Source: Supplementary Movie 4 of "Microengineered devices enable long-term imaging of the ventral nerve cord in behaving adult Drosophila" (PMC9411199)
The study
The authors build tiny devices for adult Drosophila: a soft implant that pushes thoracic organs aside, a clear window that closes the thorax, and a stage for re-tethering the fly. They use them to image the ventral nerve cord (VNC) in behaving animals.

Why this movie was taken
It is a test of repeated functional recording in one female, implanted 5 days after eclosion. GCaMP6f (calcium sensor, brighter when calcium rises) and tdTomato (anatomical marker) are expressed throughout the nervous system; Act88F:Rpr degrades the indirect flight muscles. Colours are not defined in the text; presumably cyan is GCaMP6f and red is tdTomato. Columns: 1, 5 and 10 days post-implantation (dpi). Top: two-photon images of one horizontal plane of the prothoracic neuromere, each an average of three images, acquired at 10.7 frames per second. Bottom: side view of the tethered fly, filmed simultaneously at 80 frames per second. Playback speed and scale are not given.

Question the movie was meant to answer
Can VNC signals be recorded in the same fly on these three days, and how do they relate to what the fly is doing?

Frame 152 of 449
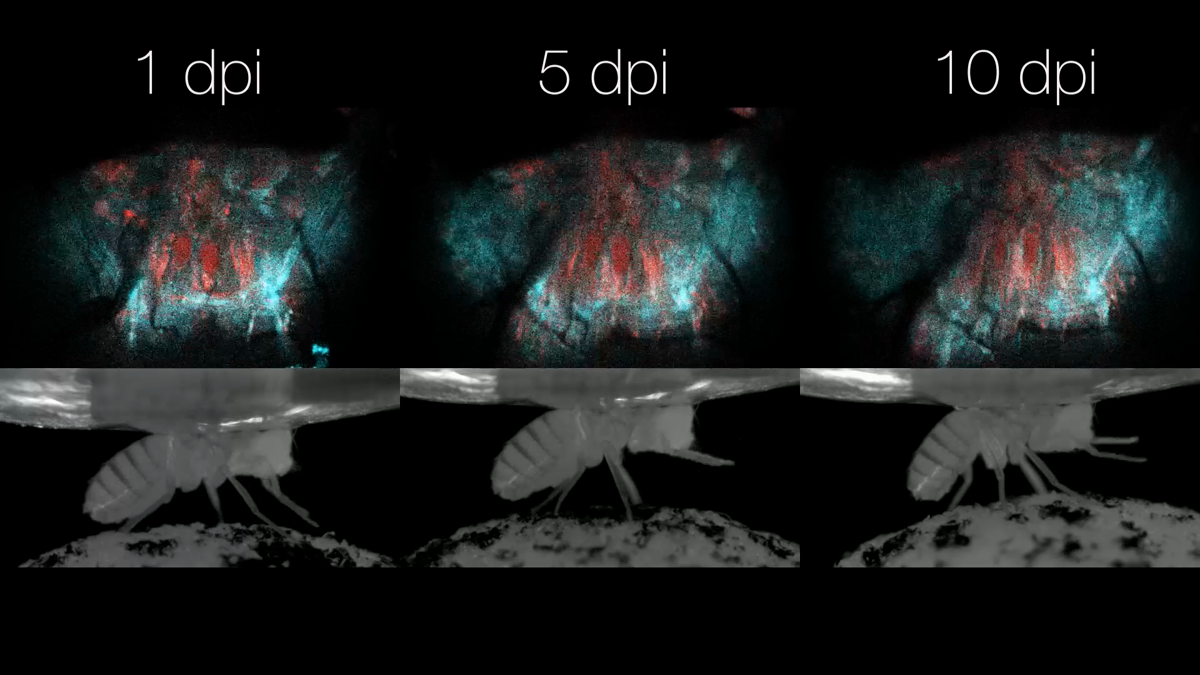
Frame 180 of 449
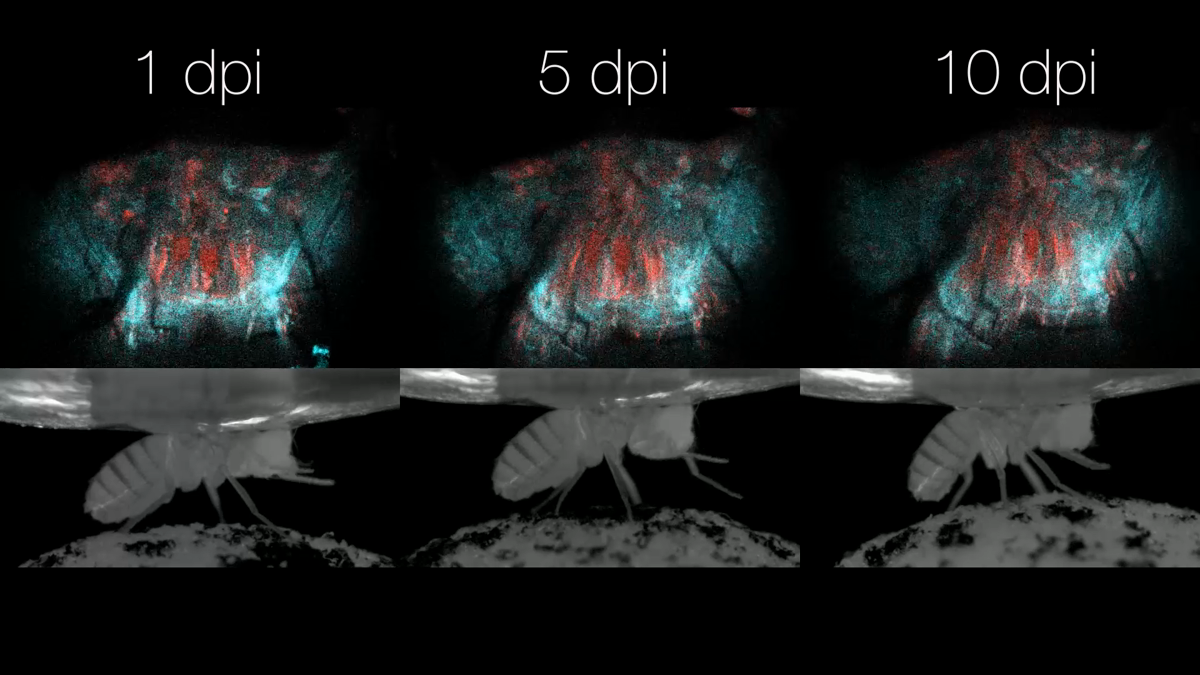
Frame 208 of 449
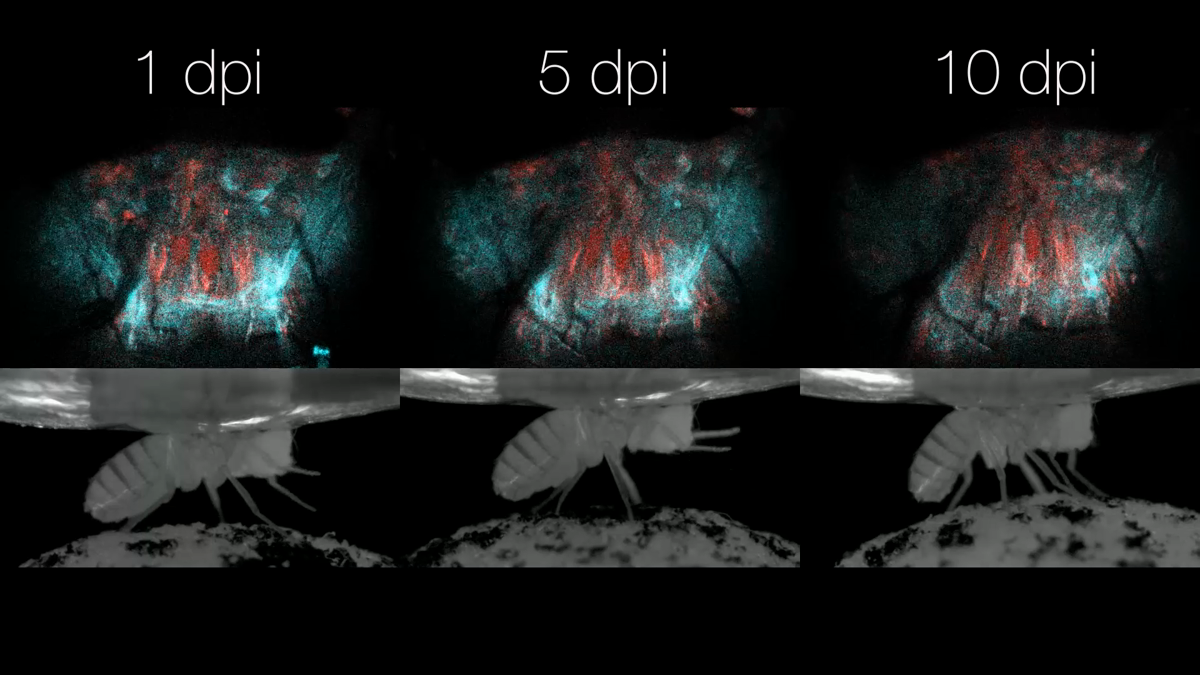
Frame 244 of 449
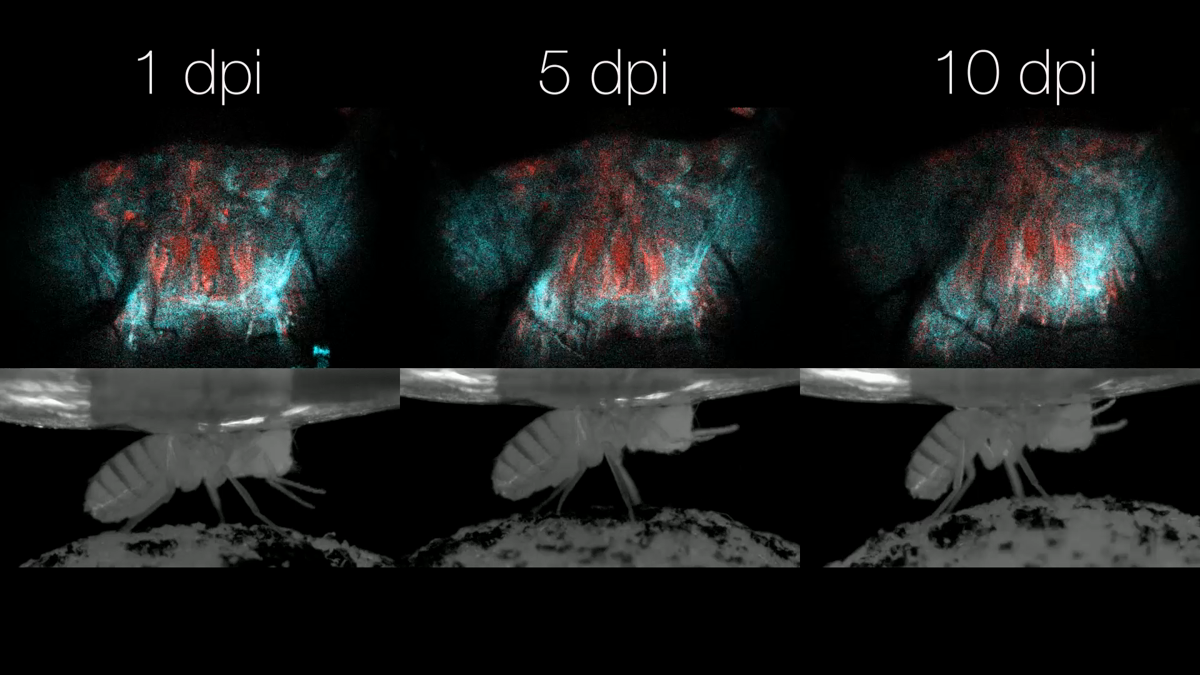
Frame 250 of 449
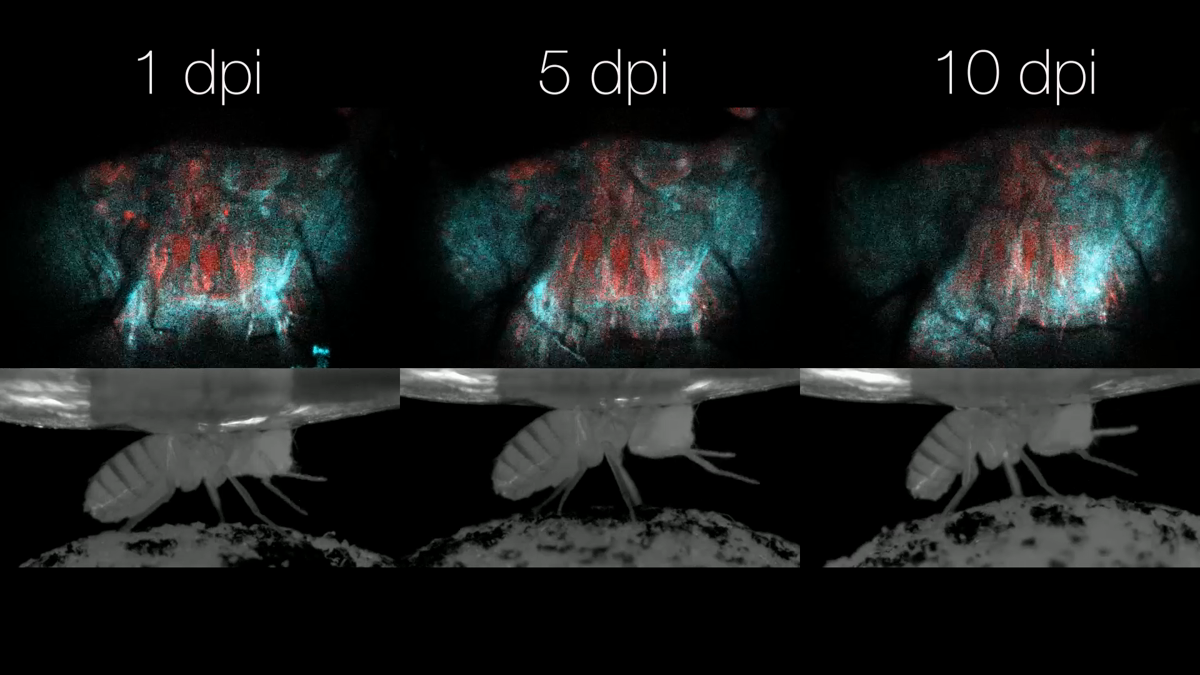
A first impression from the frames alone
The tract-end population turns on first and off last around foreleg bouts. Seen: at 10 dpi, when movement resumes, the tract-end neuropil is already broad and bright at 243-244 while lateral neuropil is still dim; lateral signal builds through 250, 256 and 272. In the 10 dpi stop, lateral neuropil fades over 152-180 while the tract-end patch is still broad, and the patch shrinks to a core only by 205-230. At 5 dpi lateral signal falls mainly over 298-337, while the tract-end patches keep shrinking to 448. The notes treat these as separate events. Together they suggest one ordering in two stops, two days apart, and in one start. Inference: tract-end neurons could carry a sustained grooming or readiness state (descending or premotor), with lateral neuropil closer to motor output and limb feedback. A higher baseline, different sensor level or saturation at the tract ends could mimic the ordering.

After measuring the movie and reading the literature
Nerve-cord tract ends dim last after foreleg grooming
In two of two measurable stops in one tethered fly, calcium signal at the back ends of the nerve-cord tracts faded about two to six times more slowly than in the side leg areas once the front legs went still, but in only one of three starts did the tract ends light up first.

The first reader proposed that tract-end neuropil turns on first and off last around foreleg bouts. "Off last" holds in 2 of 2 measurable stops, in one fly. "On first" holds in 1 of 3 rises. The cause is untested: no cell type is labelled, and calcium clearance cannot be separated from continued firing.

At 5 dpi the fly rubs its forelegs until about frame 305, touches down at about 311 and stands. Lateral leg neuropil falls with a time constant of 17 frames on both sides, the tract ends with 52 and 100. If the file plays at 30 fps, which the image interval fits, these are 0.6, 1.7 and 3.3 seconds. The order survives display gamma, removal of clipped pixels and ROI shifts, and the corrected red marker changes little. It is local: posterior patches nearby and dim pixels in the right tract region fall nearly as early as lateral ones.

At 10 dpi the frames the reader called a stop are not one, since the forelegs move until about 190. In the true stop the order is smaller: 14-22 frames lateral, 40 at the right tract end, 41 at the left posterior patch; the midline bridge overlaps lateral. The 1 dpi stop is too weak.

In the single 10 dpi start, tract end and bridge lead lateral by 4-5 frames, about one and a half images. But a leg kicks out at 234, stepping turns the ball until about 246, and the forelegs lift only at 243-244. The lead does not precede movement. Two 1 dpi rises show no consistent lead.

The cheapest account, about 45%, is slow fluorescence decay in bright tract-end cores plus that sequence of behaviours. Related papers warn of decay of about a second. Evidence against it must be stated: filtering the lateral signal predicts the tract ends at 5 dpi but fits worse at 1 and 10 dpi, tract regions sometimes fall faster, and a step-like event inside a bout did not raise the right tract end. Sustained activity, about 30%, stays open.

The source paper does not plot or describe this in the text, figures and supplements checked. Movie 5 offers no comparable stop. The nearest paper opened, PMC6197219, maps grooming-related VNC pixels; the difference in offset rate is what remains, in two stops.

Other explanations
1. Sustained activity outlasting movement (descending, ascending, premotor or sensory): about 30%. For: left tau 3.3 s, tract end holding nearer to foreleg landing while lateral already falls (t0 307 and 301 against 295-297), faster falls elsewhere, failure of the fixed filter on two days. Against: no onset lead over movement, smooth decay while the fly stands, lag only 0.2-0.5 s at 10 dpi, no cell identity.
2. Posture or load signals after touchdown: about 15%. For: the 5 dpi decay starts near landing at about 311. Against: decline continues for over 4 s with forelegs still. Load was not measured.
3. Saturation or display scaling: under 5% as the whole cause. Order survives three gammas and removal of clipped pixels at both stops. It may affect the brightest 10 dpi core (10% of samples clipped), and true linearity of the display is unknown.
4. Focus or brain motion: under 5%. Corrected red in tract ends changes 1.5-6% at 5 dpi and 3% or less at 10 dpi (right tract end, left patch); right lateral and bridge change more (27 to 22; 95 to 90).
5. Bleaching: unlikely. It would not begin at the stop, and green in a nearby red tract barely falls (63 to 59).

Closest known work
Nearest: PMC6197219 (Chen 2018; opened at passages). Same group, pan-neuronal GCaMP6s and tdTomato, horizontal T1 imaging, maps of VNC pixels that regress on grooming or walking and ROI traces over bouts. Same: regional grooming signals. Left as new: the different offset rate of tract ends and lateral neuropil, not in the passages read (its Fig. 2 traces were not viewed).
PMC9605690 (opened): about 15% of recorded descending neurons encode head grooming; warns that slow GCaMP6s decay (~1 s) carries signal into the next behaviour. Single axons, no lateral neuropil.
PMC10076225 (opened): foreleg and eye-groom ascending neurons; same ~1 s warning. Sparse lines.
PMC4599031 (opened): aBN activation gives grooming lasting tens of seconds after light, aDN-driven grooming does not outlast it. It concerns prolonged movement, not VNC signal after movement, and does not favour a persistent descending command.
PMC12844901 (search listing only): inhibitory circuits in grooming; not the same measure.

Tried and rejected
Tract end first at every start: rejected, 1 of 3 rises. 10 dpi frames 152-180 as a stop: rejected, forelegs move until about 190. One fixed slow filter of a shared drive: rejected for 1 and 10 dpi, fits at 5 dpi. Saturation, gamma, motion, focus or ROI placement as the main cause: rejected. Whole-record cross-correlation: mixed, uninformative. The first 10 dpi offset map used a window starting before the true stop and showed no order; replaced by checks. Step event at frames 75-95: mixed. Movie 5 as a repeat: no comparable stop. A published report of the same order was not found.

